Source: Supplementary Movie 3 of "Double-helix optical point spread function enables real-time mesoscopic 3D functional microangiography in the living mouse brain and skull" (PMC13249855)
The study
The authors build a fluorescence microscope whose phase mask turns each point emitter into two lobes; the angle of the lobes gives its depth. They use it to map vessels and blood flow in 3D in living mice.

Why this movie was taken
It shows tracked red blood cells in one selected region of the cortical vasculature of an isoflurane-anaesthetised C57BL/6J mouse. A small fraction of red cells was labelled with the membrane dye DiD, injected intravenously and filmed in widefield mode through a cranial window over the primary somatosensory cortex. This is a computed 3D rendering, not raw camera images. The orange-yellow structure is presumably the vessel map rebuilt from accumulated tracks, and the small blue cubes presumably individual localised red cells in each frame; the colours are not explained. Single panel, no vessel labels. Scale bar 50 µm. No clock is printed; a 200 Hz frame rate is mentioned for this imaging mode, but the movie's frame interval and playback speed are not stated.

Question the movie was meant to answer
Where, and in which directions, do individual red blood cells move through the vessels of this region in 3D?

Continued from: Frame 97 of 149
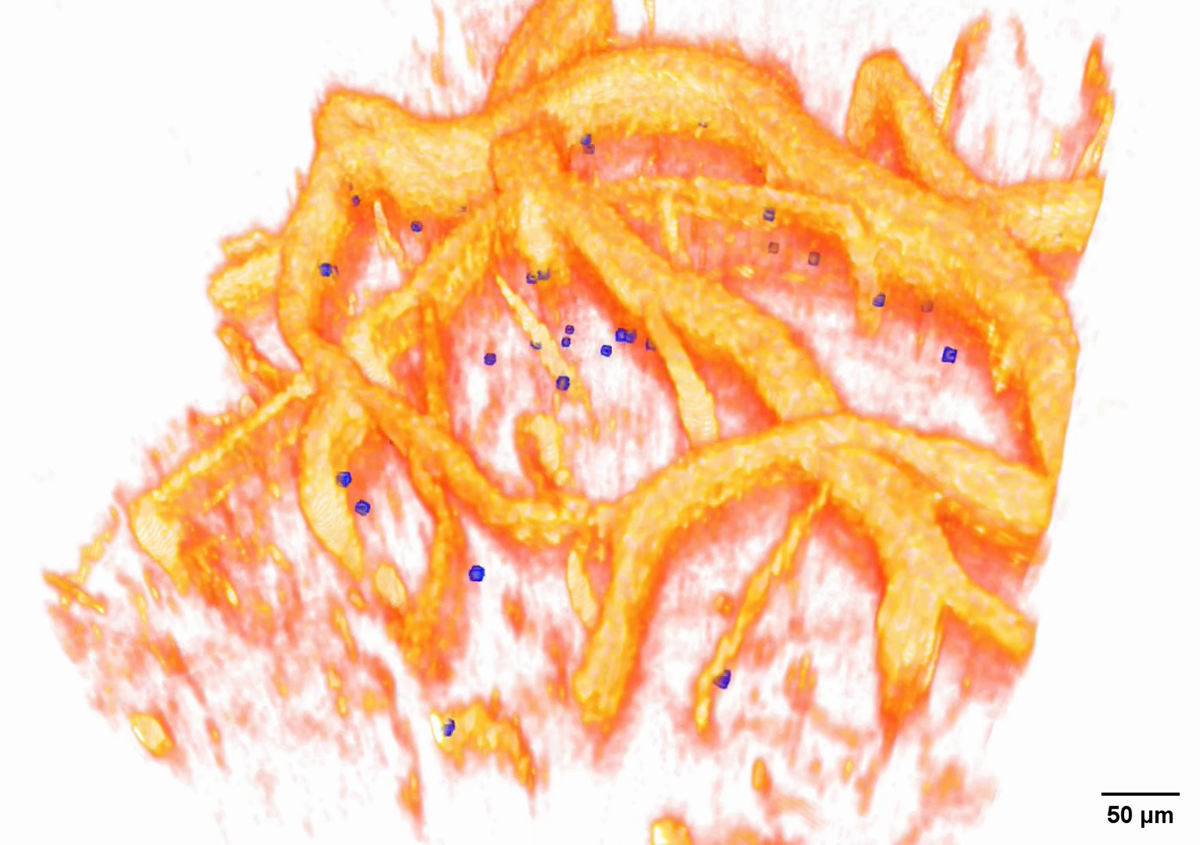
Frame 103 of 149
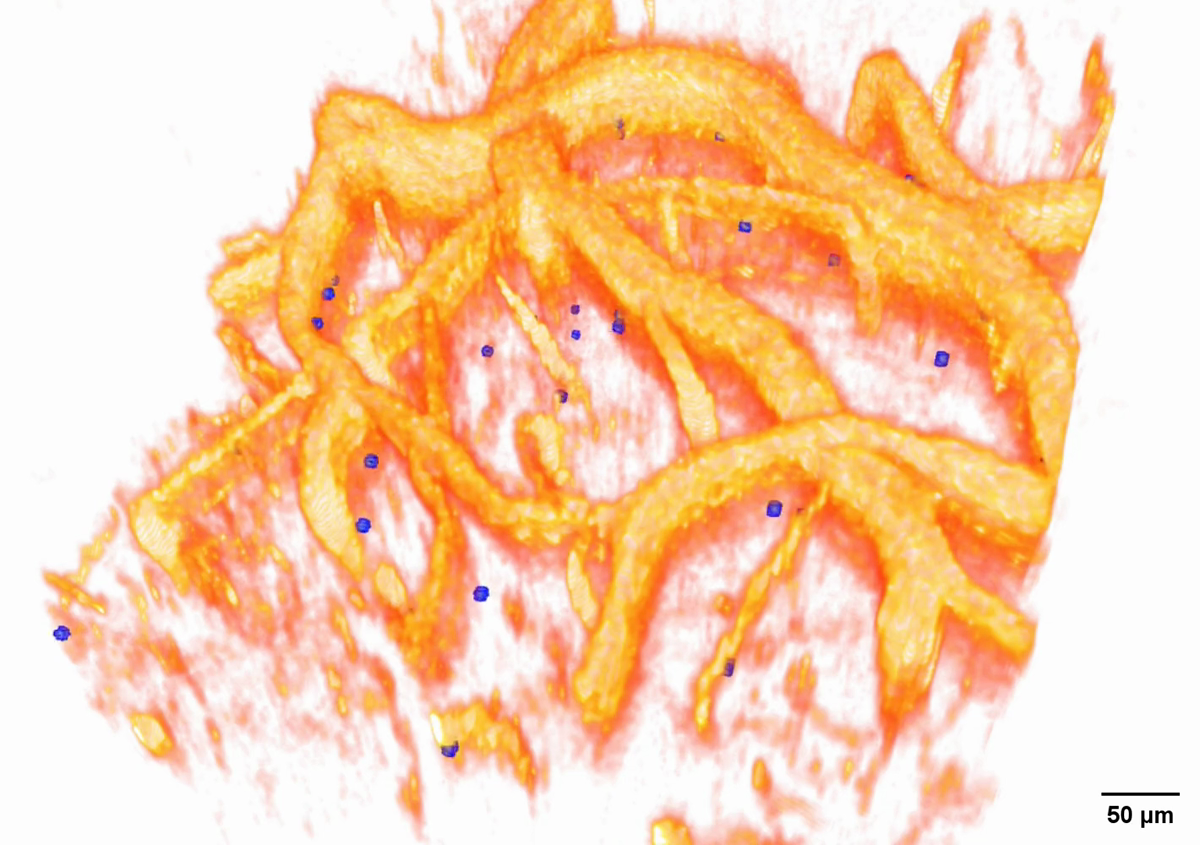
Blood beneath the lower arch's crest is moving toward the near limb again. A newly seen labelled red cell covers about 22 µm there in steady steps, and another appears behind it. This is the first fresh support for that stretch since the early notes, though a hidden vessel could carry them.

Under the top trunk, the separating pair keeps its opposing courses, about 17 µm inward and 13 µm outward, so separate small vessels look more likely. Two other cells, nearly overlapping, travel about 24 µm away from the junction along the arch's underside.

On the inner descending limb, labelled cells drop about 35 and 50–60 µm, although close spacing leaves their identities uncertain.

Under the diagonal trunk, two cells advance about 5 to 8 µm toward the central junction and the outermost is lost after a small advance. That is near the usual pace of the drift there, about 1 µm per update, so slow capillary flow probably continues. The cell at the thin diving vessel's tip swings up and down without net travel, more like depth error than flow.

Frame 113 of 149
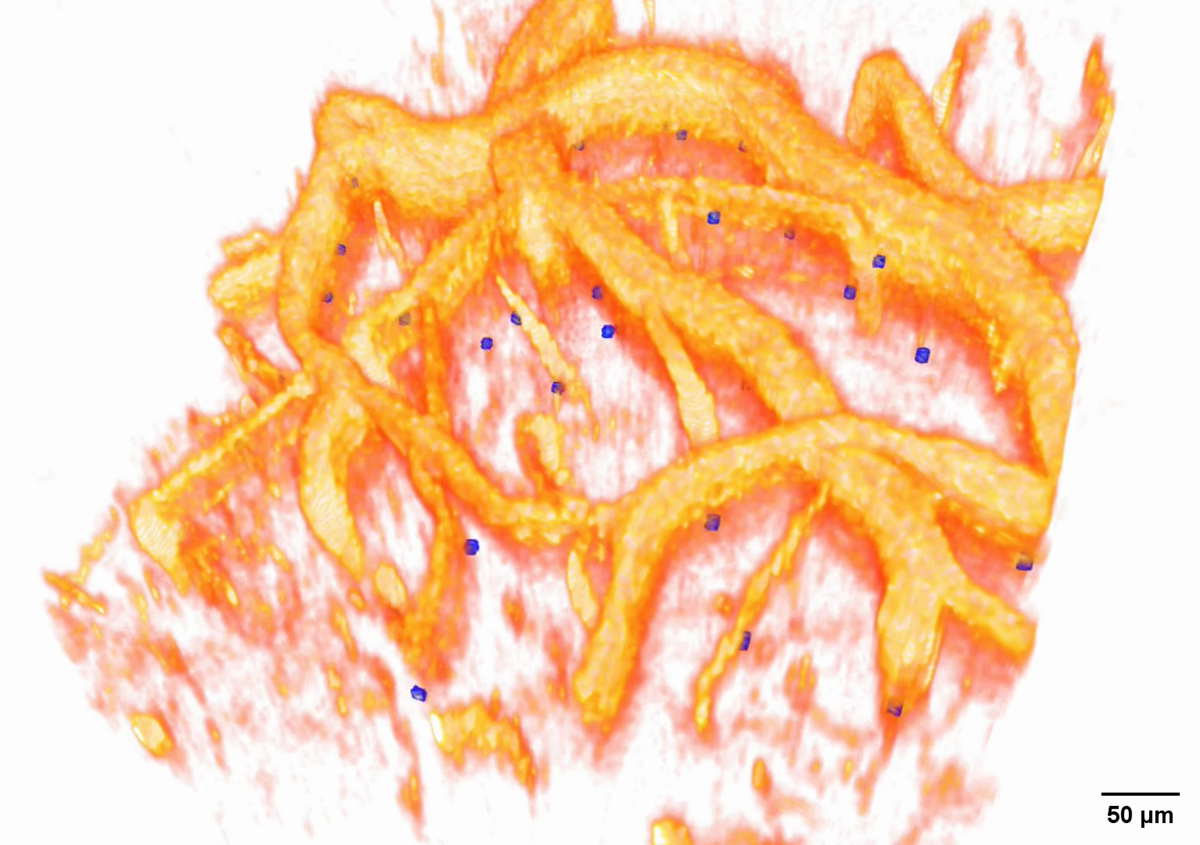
Blood under the lower arch's crest is flowing toward the near limb as a short file. The leading labelled red cell covers about 40 µm in fairly even steps, and a follower keeps close behind before being lost. Two cells sharing a course make that stretch's direction more secure, though a hidden vessel could still carry them. In the thin oblique branch, a cell climbs about 20 µm toward the arch in two bursts, supporting inflow.

Beneath the top trunk, one cell continues inward by about 21 µm while another hugging the arch's underside runs about 40 µm outward, again favouring separate vessels. On the inner descending limb, a newer cell drops about 30 µm.

The gap cell drifts steadily about 13 µm toward the junction; if it is the one I called probably stalled, very slow capillary flow fits better. Near the thin diving vessel, cells on its left side and tip still make no net progress.

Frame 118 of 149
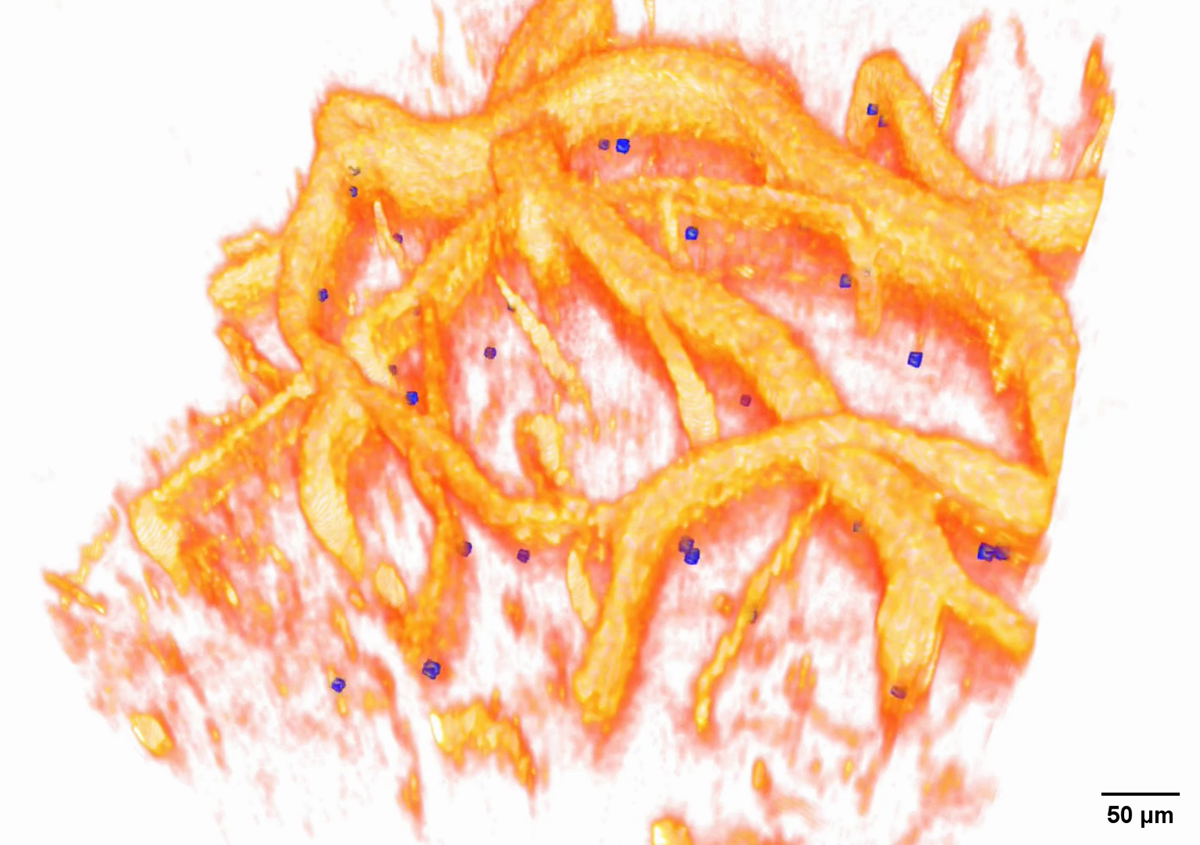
Blood is entering the lower arch's stem region again, now as a short file. Above the side arm, a labelled red cell steps about 25 µm stemward while a second comes in behind and nearly catches it; entry itself is still unseen. Near the stem's lower end a cell climbs about 11 µm, and another climbs about 15 µm in the oblique branch before fading. Under the crest, two cells travel side by side for about 20 µm, bending toward the near limb. Together these favour drainage up into the arch and over it, though hidden vessels could still carry them.

On the inner descending limb, one cell drops about 31 µm. Below the crossing, however, the lowest cell rises steadily by about 18 µm, so the descent I described there cannot be the only route; a second vessel probably overlaps it.

The gap cell gains only about 5 µm toward the junction, keeping up its very slow drift, while the faster inward cell beneath the top trunks covers about 17 µm. Two cells in one gap at such different paces probably lie in separate vessels. Under the diagonal trunk, several cells only jitter, then are lost together, so flow there remains unresolved in this interval.

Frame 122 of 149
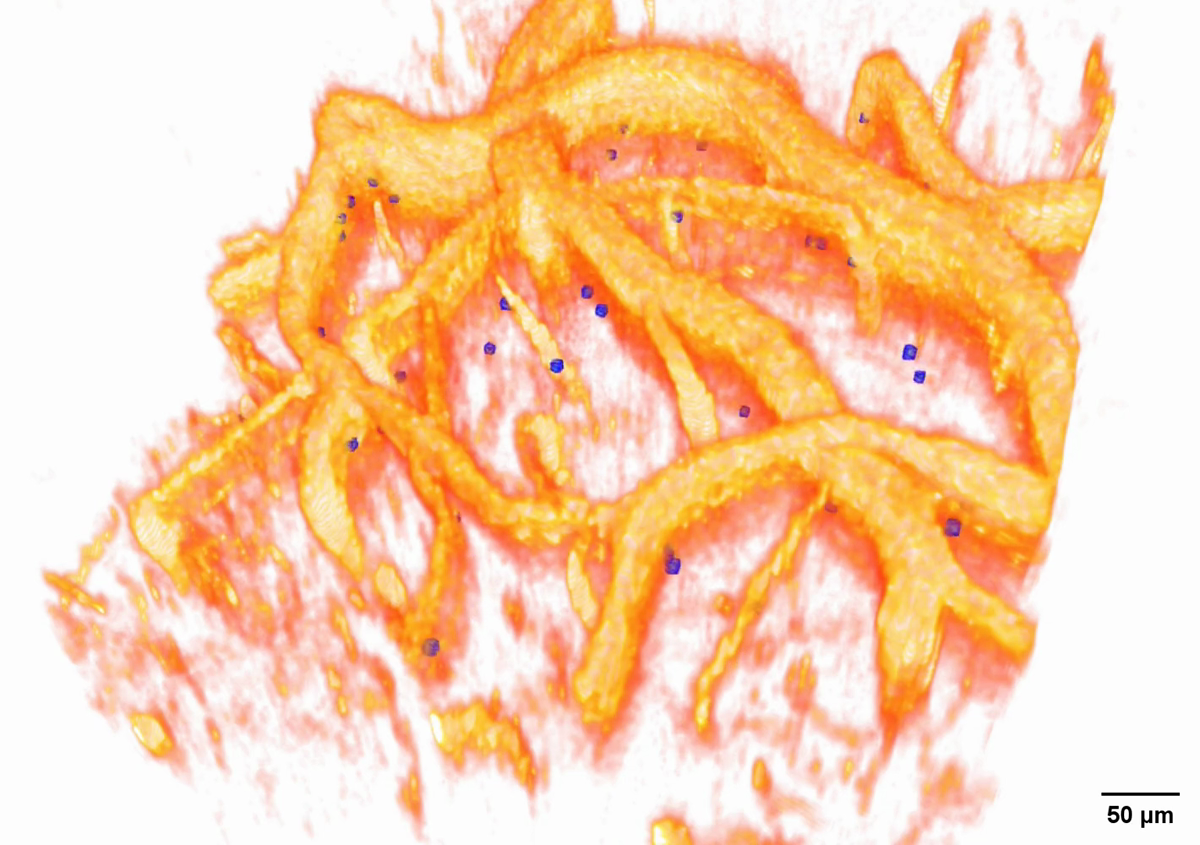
Blood keeps flowing under the lower arch's crest toward the near limb and into that limb. One labelled red cell shifts about 21 µm beneath the crest, though it appears displaced downward in one step. The two cells already at the bend stay close together, and the clearer one gains about 14 µm down the limb, so the route now reaches from crest to descending limb. Supply from the stem is less clear: the cell I described climbing at its lower end slips back about 15 µm and is lost, and the oblique-branch cell disappears without progress. A cell above the side arm lies about 27 µm nearer the stem, but a break in its track leaves identity uncertain.

On the inner descending limb, a cell drops steadily by about 25 µm as others gather near the bend. Below the crossing, the lowest cell rises another 14 µm, strengthening the case for a second, opposing vessel. Two cells newly seen under the diagonal trunk barely move, consistent with slow or axial flow.

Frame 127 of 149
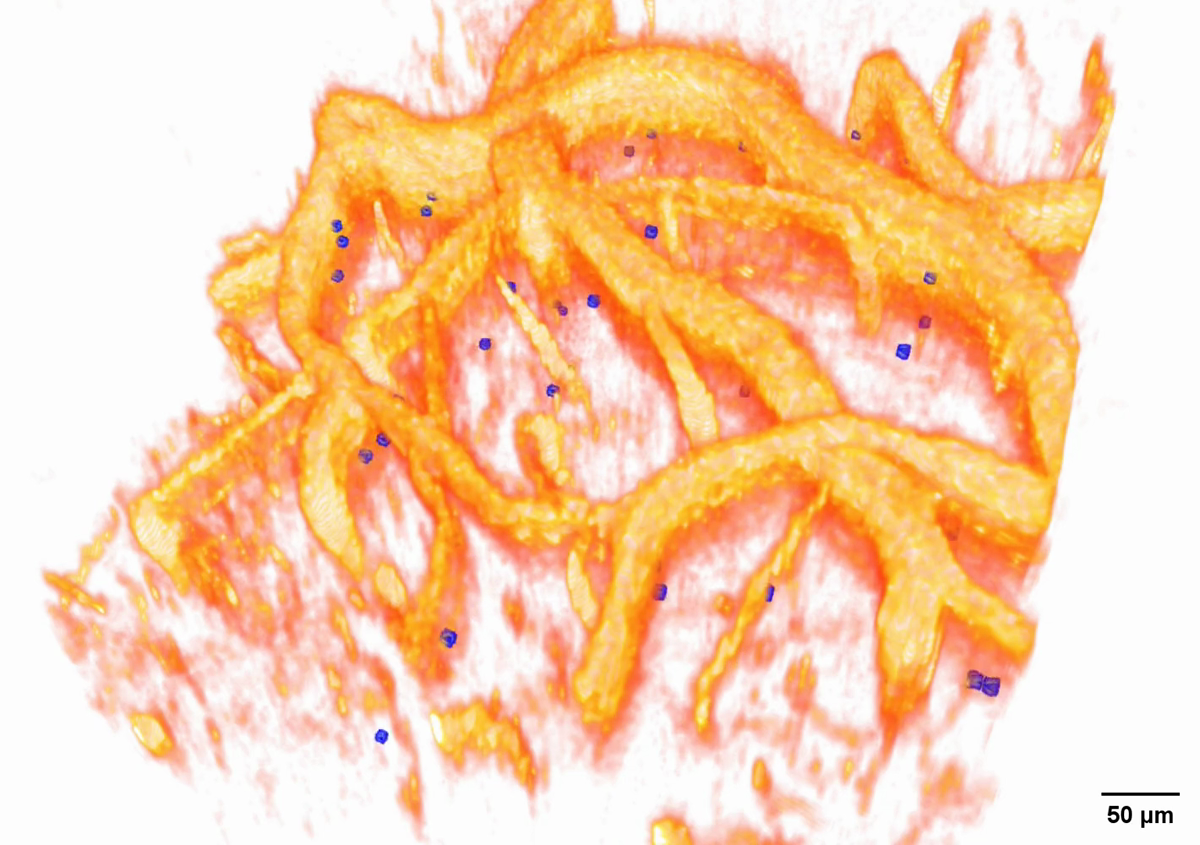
Red cells in the gap beneath the top trunks behave differently from one another. One labelled cell climbs about 36 µm toward the overlying trunk, but almost wholly along the direction of depth scatter and mostly in one step, so an ascending capillary, depth error or a switch between cells would all fit. Its former neighbour creeps about 4 µm toward the junction, in line with its very slow drift. Closer in, a cell gains about 20 µm toward the central junction, while cells under the arch edge outward again.

Down the lower arch's near limb, a cell descends about 19 µm, then stays put, perhaps turning along the viewing axis. Two cells newly seen below the side arm move stemward as a pair, the leader by about 20 µm, supporting inflow there. The oblique-branch cell makes no clear progress.

One cell advances about 22 µm along the upper-left trunk's lower margin. On the descending limb, a close pair creeps down about 10 µm while the cell below them only jitters, and the pair below the crossing barely moves. Right of the thin diving vessel, a cell drops about 37 µm away from the trunk with one rebound, then vanishes: perhaps a separate capillary, or depth error.

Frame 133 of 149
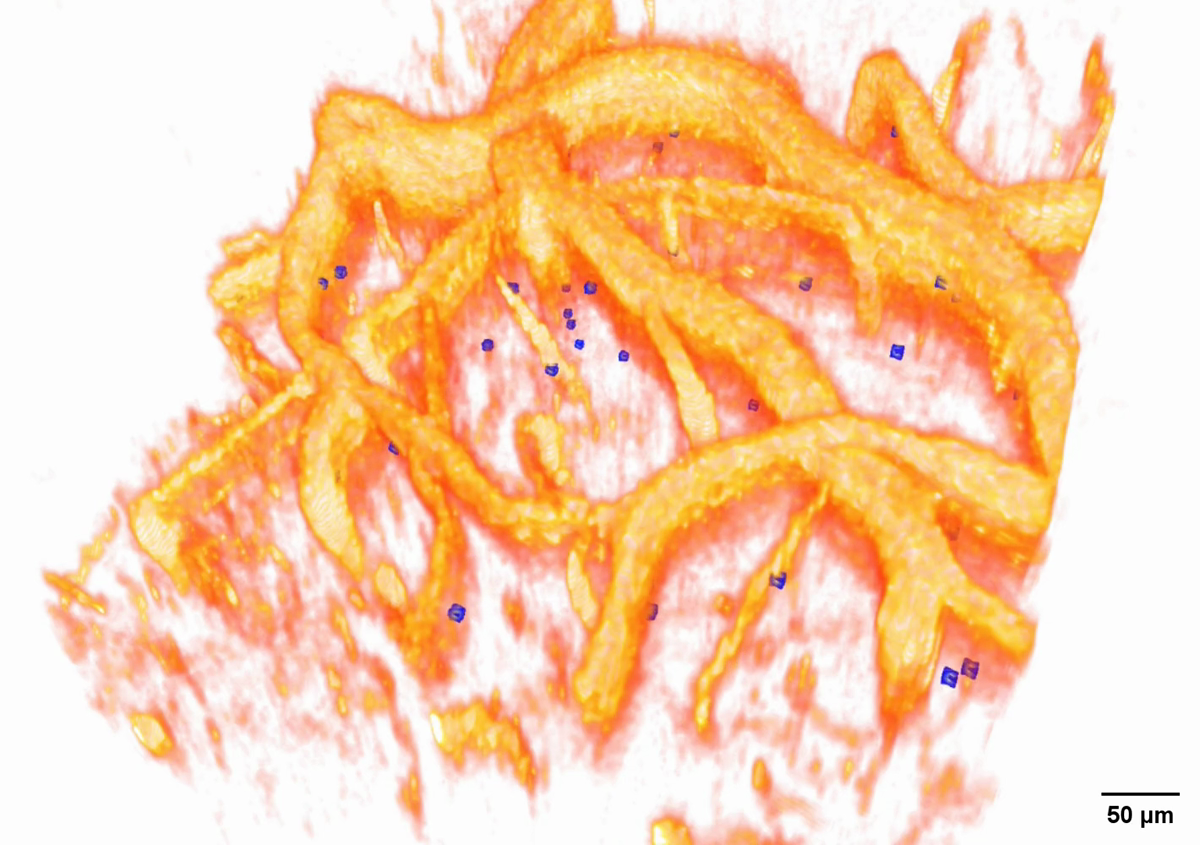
Blood beside the thin diving vessel is now creeping toward the central junction. Four labelled red cells line up there, and the upper and middle ones rise gradually by about 12–14 µm. Single-file passage through one capillary would explain this; the lowest swings nearly as far without clear progress, so depth error still blurs the direction. Cells to the left, right and farther out make little net headway.

Around the lower arch, the pair below the side arm advances about 17 µm stemward, still travelling together, so inflow there is better supported. The cell on the near limb resumes its descent by about 14 µm, making the earlier pause more likely slow or axial flow. In the oblique branch, a cell reappears about 10 µm nearer the arch, weak support because its track broke.

Under the top arch, two cells run about 14–18 µm outward while another heads toward the junction, again separate routes. One cell descends the upper-left limb by about 38 µm. Below the crossing, the lower cell rises about 17 µm, supporting the second, opposing vessel.

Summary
The cortical circulation in this region sends red cells through broad trunks and much finer vessels, and sparse DiD labelling lets single cells report local flow. The vessel layout stayed fixed while cells streamed past it. The display is held at frames 1–13, 51–59, 71–79 and 133–149, with only 97 distinct states, so pauses there are not arrested flow and speeds cannot be given. If one update were one 5 ms camera frame, which is not stated, the cell rounding the lower arch would travel at about 0.8 mm/s, near published capillary means of about 1 mm/s and below arteriolar ones (PMC10362155). Cells rose beside the lower arch's forked limb, passed under its crest and descended its near limb (17–39); at 100–133 one cell apparently covered about 125 µm from crest to near limb. Cells moved stemward beside its side arm at 20–45, 61–91 and 113–133. Beside the upper-left trunk, cells went down the inner limb and along the lower margin toward the central junction, most clearly at 47–64, when a file descended about 50–65 µm. One cell ran about 70 µm inward along the outlying branch (1–64). Known physiology suggests arterial supply and venous drainage, but the movie identifies neither.

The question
The movie answers this partly. Direction is best supported down the upper-left trunk's inner limb, along that trunk's lower margin toward the central junction (17–24, 64–70, 87–97), inward along the outlying branch, stemward and up the oblique branch at the lower arch, and from crest to near limb. Under the diagonal trunk and left of the thin diving vessel, slow cells drifted about 45–60 µm toward the central junction from both sides (19–109), suggesting converging flow. Close beneath the top trunk a file moved outward throughout, while in the gap farther out a cell, if the same one, moved about 135 µm inward (69–131). Below the crossing, one route descends (29–43, 89–112) and another, farther in, rises; one cell there climbed about 85 µm (38–93). Entry into the stem was never seen. Positions scatter about 2.4 times more along one direction, probably depth, than across it, so single shifts of about 10 µm along it mean little. Vessel surfaces hiding cells, perspective and broken tracks leave axial motion and exact vessel assignment unresolved.

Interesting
1. Two sites beside the thin diving vessel, at its tip and to its left, are marked in most updates throughout, with net sideways shifts of only about 4–10 µm, while others travel 65 µm in seven updates. Each could be a nearly stalled capillary cell, or a fixed fluorescent particle; confidence in near-immobility is high, in the cause low. Raw depth tracks plus a fluorescent plasma dye would separate stalling from axial flow or an extravascular particle.

2. Nearby cells in the gap beneath the top trunks move in opposite directions (92–103), probably in separate small vessels. Confidence is moderate for opposed flow, low for the anatomy. Two-photon angiography with line scans in each vessel would test this.

3. Labelled cells sometimes travel as close pairs, under the crest (113–122), on the upper-left descending limb (123–130) and below the side arm (123–133), although few cells are labelled. They might be red-cell trains, adhering cells or chance neighbours; split localisations of one cell are also possible. Confidence is low. Comparing spacing with random simulations, at several labelling fractions and with a second dye, would help.

